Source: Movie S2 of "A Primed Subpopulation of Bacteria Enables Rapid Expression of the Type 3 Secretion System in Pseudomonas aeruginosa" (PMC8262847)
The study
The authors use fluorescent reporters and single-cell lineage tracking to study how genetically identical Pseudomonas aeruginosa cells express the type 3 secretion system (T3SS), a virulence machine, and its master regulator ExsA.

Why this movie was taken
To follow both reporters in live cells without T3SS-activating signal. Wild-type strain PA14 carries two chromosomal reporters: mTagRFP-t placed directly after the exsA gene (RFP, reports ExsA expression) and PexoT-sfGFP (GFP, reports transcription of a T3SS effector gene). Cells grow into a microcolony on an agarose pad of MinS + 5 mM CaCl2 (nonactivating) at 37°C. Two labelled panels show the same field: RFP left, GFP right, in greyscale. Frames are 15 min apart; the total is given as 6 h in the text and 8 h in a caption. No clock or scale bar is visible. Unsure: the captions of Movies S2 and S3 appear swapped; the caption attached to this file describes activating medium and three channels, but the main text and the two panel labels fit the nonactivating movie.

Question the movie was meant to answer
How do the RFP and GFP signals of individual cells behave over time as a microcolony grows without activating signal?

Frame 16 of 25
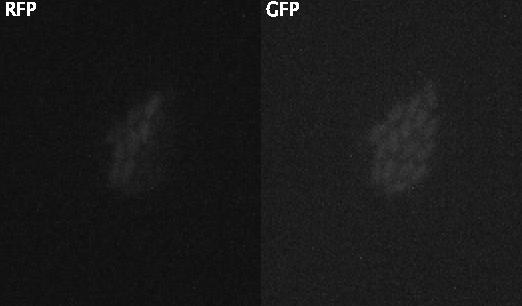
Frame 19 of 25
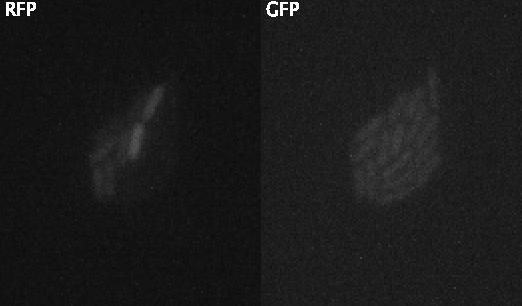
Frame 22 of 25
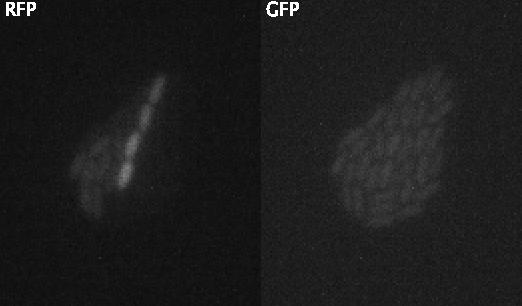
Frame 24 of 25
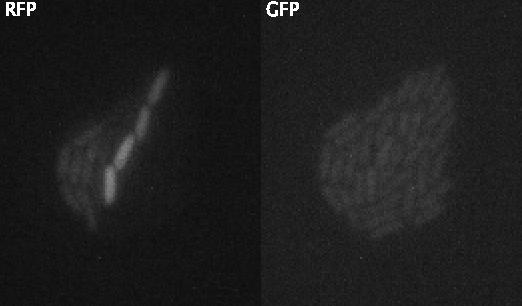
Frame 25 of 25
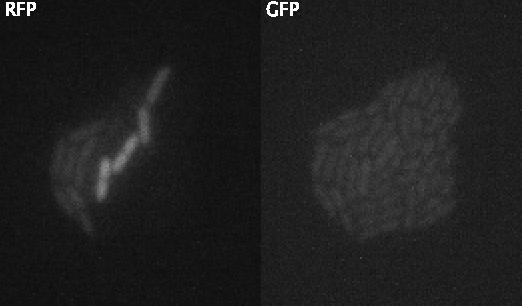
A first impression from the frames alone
One small family becomes exsA-high in high calcium while the T3SS target promoter stays near basal. Seen: two sister rods rise steeply in RFP from about frame 17. Their four descendants are far brighter than adjacent rods, while GFP stays dim across the colony. Known: ExsA activates its own operon and exoT, but ExsD should block it in high calcium. Inference: the ExsA-independent, cAMP-linked promoter upstream of exsA may have fired strongly in one lineage, giving a primed state with much regulator and no target output. A rise at only one site in the lineage tree looks like a switch rather than general leakage. One family gives no frequency, and a reporter mutation is not excluded.

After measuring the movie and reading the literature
One bacterial family switches on a virulence regulator
In medium meant to keep their toxin-injection machine off, one bacterium's four descendants strongly switch on its master regulator while a toxin gene stays almost silent, which is the "primed" state the authors themselves describe.

What cannot be tested comes first. This is one family in one colony, the only movie of the calcium condition, with no promoter mutant, regrowth or wash-in. The event can be confirmed; its cause cannot.

Pseudomonas aeruginosa should keep its type 3 secretion system shut in high calcium. Here two end-to-end rods stand out in the RFP that reports ExsA from frames 16-18 and are four by frames 20-21. Their RFP above background climbs from about 20 to 71 while the right flank stays near 8. Nothing saturates and the background is steady.

The exoT reporter barely follows: 27.3 in the family against 22.5 in adjacent cells at frame 25. This small excess could be promoter leak, red bleed-through or stacking. In the activating-medium movie one mixed colony brightens strongly in both colours, so the strain can show coupled output.

Two findings run against the first reading. The colony is graded: its left half was brighter than its right by frames 12-15, and this cohort rises too, to about 24, so there was not one site of rise. And because mTagRFP-t matures in about 87 min, the event may have begun in the mother of the two sisters (inference).

The best explanation is the primed state, about 80%. A rare pulse from the cAMP-dependent exsA promoter, reinforced by ExsA feedback, is the likely trigger, but for this family that is borrowed from other work. The exsA promoter acting alone is probably incomplete. Mutation is unlikely because primed cells make up several percent of the population and exsD loss lights GFP in calcium, but it is not excluded. Slower dilution alone fails, because integrated family RFP rises 3.4-fold.

I also asked whether the bright family grows more slowly. Length against colony area said yes; optical-flow expansion said no, with the opposite sign. I make no growth claim.

None of the main finding is new. The source paper cites the movie for RFP-bright cells in GFP-dim colonies, a caption says the same, and Fig 3 shows RFP-high mothers giving ON colonies after chelator. A 2026 paper from the same laboratory, which I opened, shows cAMP controlling the primed fraction in calcium and proposes the promoter-plus-feedback model. What remains is a descriptive graded pattern in a single colony.

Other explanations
1. Reporter or regulatory mutation in one cell (about 5%). For: heritable within the movie. Against: RFP-high cells are 4-9% of the population, too common for mutation, and exsD loss makes GFP bright in calcium (Fig S1C). Not excluded for this family; no regrowth test.
2. Dilution change or late maturation alone, without a transcription rise (about 5%). For: slow RFP maturation. Against: integrated family RFP rises 3.4-fold in 90 min, a net gain that slower dilution cannot give; maturation of earlier protein may contribute part of it.
3. Early full T3SS-ON switching with GFP still to come (about 10%). For: GFP about 20% higher; some cells in calcium have raised GFP (Fig 3A). Against: in activating medium the visible RFP-to-GFP lag averages 18 min, whereas here RFP climbs for over 2 h with little GFP; the authors never saw GFP-positive cells in this condition.
4. Artefact of focus, scaling, saturation or glow (under 2%). Against: steady background and no saturation, rod-shaped signal, left/right asymmetry unlike symmetric glow.
5. The GFP excess is red bleed-through or cell stacking, not exoT leak: not excluded; there is no single-colour control movie.

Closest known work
PMC8262847 (source, opened): same phenomenon and movie, named the primed subpopulation. It does not plot this family's kinetics or the graded colony.
PMC13251382 (mBio 2026, same laboratory; abstract, Results, Discussion and most Methods read): same dual-reporter strain and medium; RFP+/GFP- cells by flow cytometry, fraction set by cAMP and Pil/Chp; injectisomes in 5 of 35 (14%) PA14 cells in calcium; model of PexsA noise plus exsCEBA feedback. Differs: populations and cryo-tomography, no time-lapse of a switching family in the parts read. It addresses the first reader's mechanistic question.
Marsden et al. (not opened; reported): PexsA disruption abolishes or strongly reduces, and vfr deletion reduces, the T3SS-expressing fraction.
PMC5930308 (search listing only): bistable T3SS expression in another setting.
Left as new: only descriptive kinetics of one family and a graded left/right pattern in one colony.

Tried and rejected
Growth cost of the bright family: length versus area suggested slower growth, but optical-flow expansion gave the family equal or faster growth (0.81-0.90 against 0.73-0.76 doublings/h) and varied from 0.007 to 0.32 per frame; relative-threshold area and skeleton masks were unstable, so they count neither way. Four rods staying undivided over frames 21-25 (60 min) is also unremarkable, since the colony doubles in about 70 min. Claim withdrawn.
Saturation, background drift, misregistration: maximum 143/255, stable background, best shift within 2 pixels. Perfectly flat GFP: rejected, a small excess tracks the family. Single-site switch: rejected, a left cohort also rises. Dilution alone: rejected by integrated RFP. A per-cell lineage tree was not attempted because GFP is too blurred to segment every neighbour. Positive control: the sm003 mixed and ON colonies show GFP rising strongly with RFP.

